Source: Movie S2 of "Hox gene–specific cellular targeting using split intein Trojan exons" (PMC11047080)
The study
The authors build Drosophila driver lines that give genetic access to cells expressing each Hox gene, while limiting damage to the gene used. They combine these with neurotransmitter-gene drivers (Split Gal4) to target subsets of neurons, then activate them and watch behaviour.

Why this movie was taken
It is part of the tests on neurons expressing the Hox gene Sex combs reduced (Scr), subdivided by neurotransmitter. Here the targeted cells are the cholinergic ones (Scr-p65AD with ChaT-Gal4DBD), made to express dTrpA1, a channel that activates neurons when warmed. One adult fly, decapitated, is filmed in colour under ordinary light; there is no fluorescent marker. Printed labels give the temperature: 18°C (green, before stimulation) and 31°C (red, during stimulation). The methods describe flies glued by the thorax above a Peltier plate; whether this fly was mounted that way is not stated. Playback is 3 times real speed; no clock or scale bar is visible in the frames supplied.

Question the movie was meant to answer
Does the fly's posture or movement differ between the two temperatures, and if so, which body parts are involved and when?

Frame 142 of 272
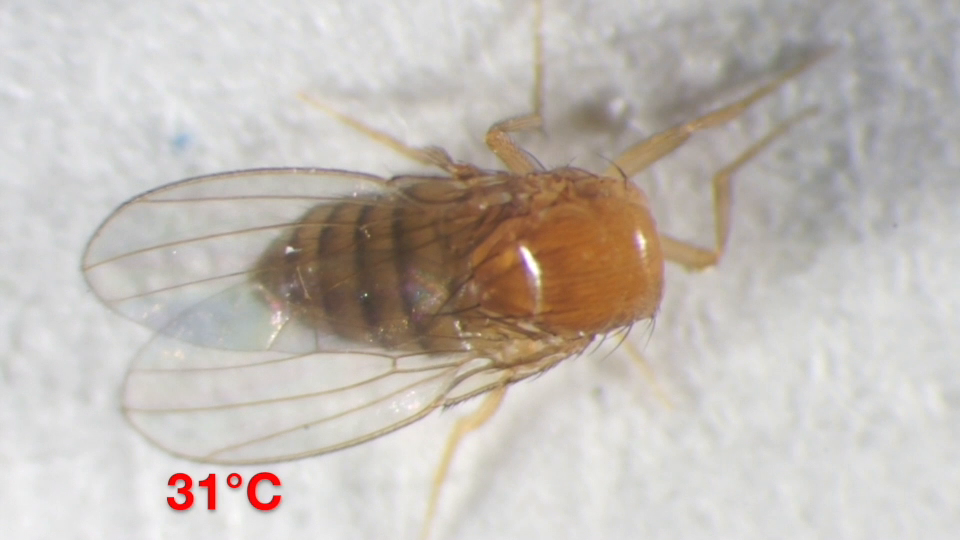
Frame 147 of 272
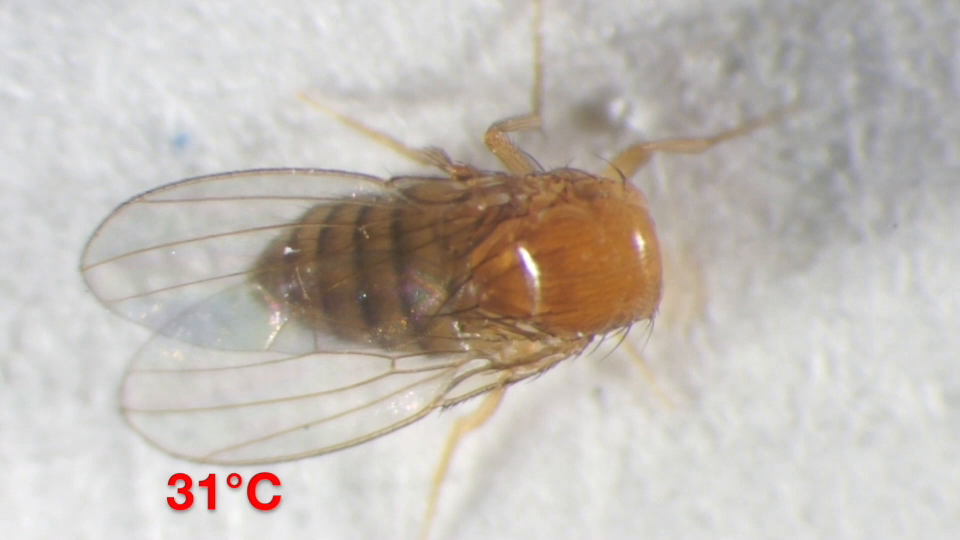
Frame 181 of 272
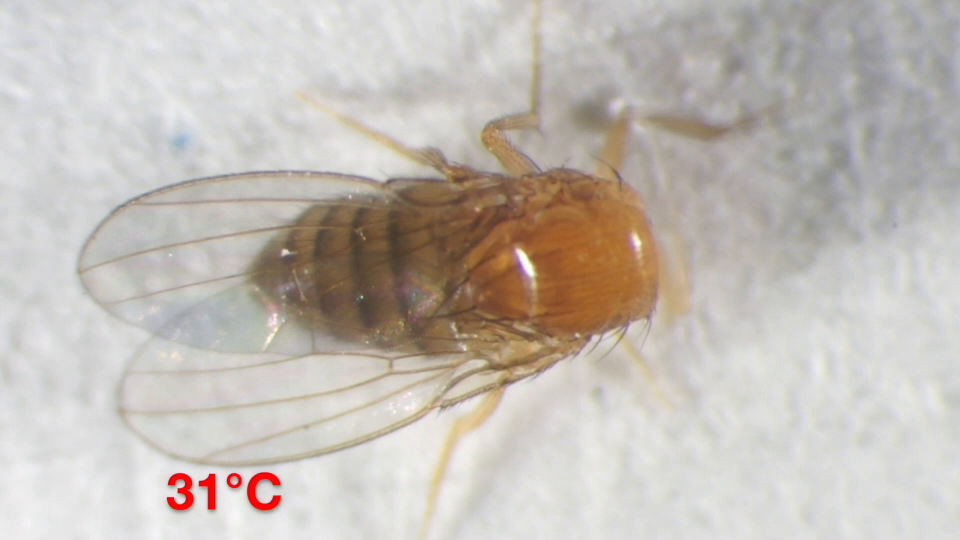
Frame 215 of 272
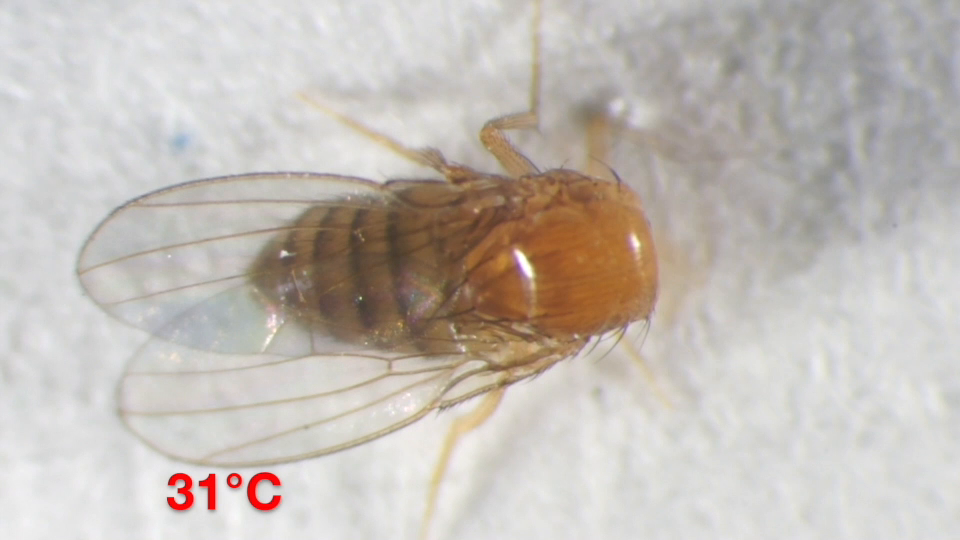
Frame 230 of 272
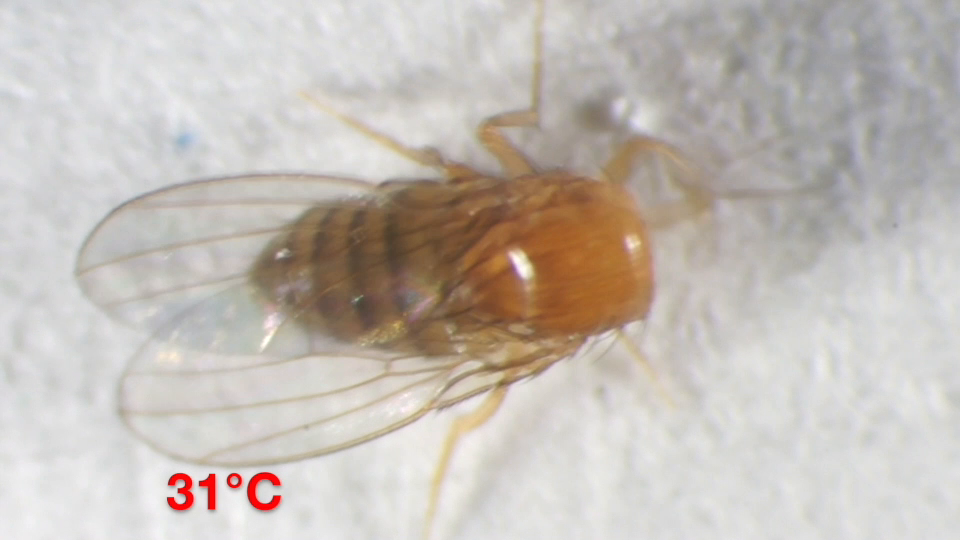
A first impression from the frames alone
Backward body shift may be an active weight transfer by middle and hind legs, not a passive push from the forelegs. Seen: the body starts sliding back at about 138-148, before sustained two-leg rubbing begins at about 150. It then creeps, and it never returns. The left middle-leg knee is carried back while its tip stays almost in place, so the angles of that leg change. Established: a standing fly must support its weight on the middle and hind legs when both forelegs lift. Inference: the shift could be a postural adjustment that prothoracic circuits request from the second and third thoracic segments without the brain. If so, the response is not truly confined to the foreleg segment; the posterior legs would be acting by slow tone rather than stepping. Foreleg push, loss of foreleg support and slippage remain alternatives.

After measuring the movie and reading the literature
Headless fly shifts backward during foreleg rubbing
In one film of a warmed, headless fly, the body moves backward in two jumps and a slow creep around the time it starts rubbing its forelegs; only the first jump coincides with a foreleg letting go, and whether muscles or simple settling and slipping cause the shift cannot be told from the film.

The claim needs muscle or force data, and none can be had from these files. What can be checked is where and when the body moves, in one fly and one film.

The backward shift is real. At 18°C the body only drifts about a pixel, and camera shake cancels out. At 31°C the thorax moves 20.5 px backward, about a tenth of its length. Its course is not as first described. The lasting movement starts at frame 140, not 138, reaches 4.9 px by 144, creeps to 10.4 px, and then jumps 7.3 px at 229-231. That second jump, the largest part (35%), was missed, and the rig itself was moving near it. The left middle-leg tip said to be planted is outside the frame; only its shaft is visible.

I asked whether a foreleg letting go explains the shift. Of three releases, one (the left foreleg at 140) goes with a lasting step, in the same frame in which its tip first slides. The first right-foreleg lift gives a 0.5 px shift that mostly reverses when the leg is put down. The second gives only 0.2 px. So the matching step is about 23% of the total. Also against this reading, the body drifts by 0.2-0.4 px just before two of the releases, small but above the tracking noise. The second jump happens with both forelegs already rubbing.

Joint angles of the left middle leg change by 5-9 degrees, smoothly with the body, and the right middle leg's end stays put. This is what carrying the body over planted feet gives, whether driven by muscle or by gravity. The body also tilts, but the direction is undecided. A test linking body speed to rubbing found nothing, but it failed on the part where the body visibly moves too, so it carries no weight.

I still favour passive settling and slip, at about even odds for the whole shift and somewhat better for its first step. An active brace is possible. Fig. 4D also shows labelled processes in the middle and posterior neuromeres, so the posterior legs may not be outside the stimulation. This is inference.

The paper reports only foreleg grooming in the parts read (Figs. 2 and 4, text, supplement methods and legends). The closest paper opened is PMC5740276, on mechanical load transfer in walking stick insects. What is new is only the description of this movement in one headless fly, with no control and no repeat.

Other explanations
(1) Active weight transfer by middle and hind legs at the request of prothoracic circuits: about 18%. For: sub-pixel body drift before 2 of 3 releases, long creep, no return. Against: changes are those of legs carried by the body; no visible posterior movement of their own. Needs muscle or force recording; not possible here. (2) Direct activation of labelled processes in the middle and posterior neuromeres: about 10%. For: Fig. 4D shows bright Scr-ChaT streaks there. Against: no twitch or step. Untested. (3) Rig disturbance or slip producing the second jump: about 12% as main cause of the total; excluded for 139-147 (background within 0.1 px). For: background moved at 222-231 and the left middle-leg shaft shifted about 1-1.5 px near the frame edge at 229-231. Against: the body moved 7 px relative to a background that moved about 0.4 px at the same time. (4) Push by the left foreleg while planted: about 6%. For: it is extended at 139. Against: its tip slides back from 140. (5) Rubbing strokes drive the creep: about 4%. The coupling test gave Spearman 0.14, p=0.17-0.18 over 151-272, but the same test also failed (0.15, p=0.52, n=21) over 119-150 where the body visibly moves, so its null does not count.

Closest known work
Nearest opened: PMC5740276 (passages): in stick insects, load passes mechanically between legs, shown with forces, muscle recordings and a static model. Same: load redistribution among legs in stance. Different: walking, intact animal, unloading caused by another leg's touch-down. PMC13009157 (passages): fly front-leg hair-plate neurons drive posterior postural reflexes; silencing changes resting tarsus positions; no backward body shift on foreleg release. PMC12844901 (passages): headless flies with inhibitory 13A/13B neurons manipulated hold forelegs extended or flexed; no body shift in the passages read. PMC9529259 (passages): insect leg sensors signal unloading and slipping. Not opened: PMC8694699 (grooming rhythms), PMC4107972 (grooming in decapitated flies). Left as new: only the description of this shift in one headless, thermally stimulated fly; my searches found no direct match, but they search titles and abstracts only.

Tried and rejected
Camera drift as cause of the first step: rejected, background within 0.1 px. Coupling of body speed to foreleg motion: null, but failed its own positive control, so discarded. Tilt sign from sharpness and red/blue focus: undecided. My earlier statement that the first right-foreleg lift reversed fully was too strong: about 0.5 of 0.7 px returns. My earlier statement that nothing precedes foreleg release was also too strong: 0.1-0.4 px drifts do, in the thorax, shoulder edge and left middle knee, and the right hind distal part reads +0.2 px at 122. A 1.4 px reading of the right hind knee at 229 is treated as tracking noise because 228-229 are near-duplicate frames. Small changes of the right middle-leg end (+0.4 px at 127) and right hind distal part (-0.3 to -0.6 px in y at 123-127) during the first right lift are unexplained. Discarded tracks: a check (misplaced or saturated), background region 3 after locking on the label, left foreleg after 142, y=8 row in a check. Movie S1 gives no test.

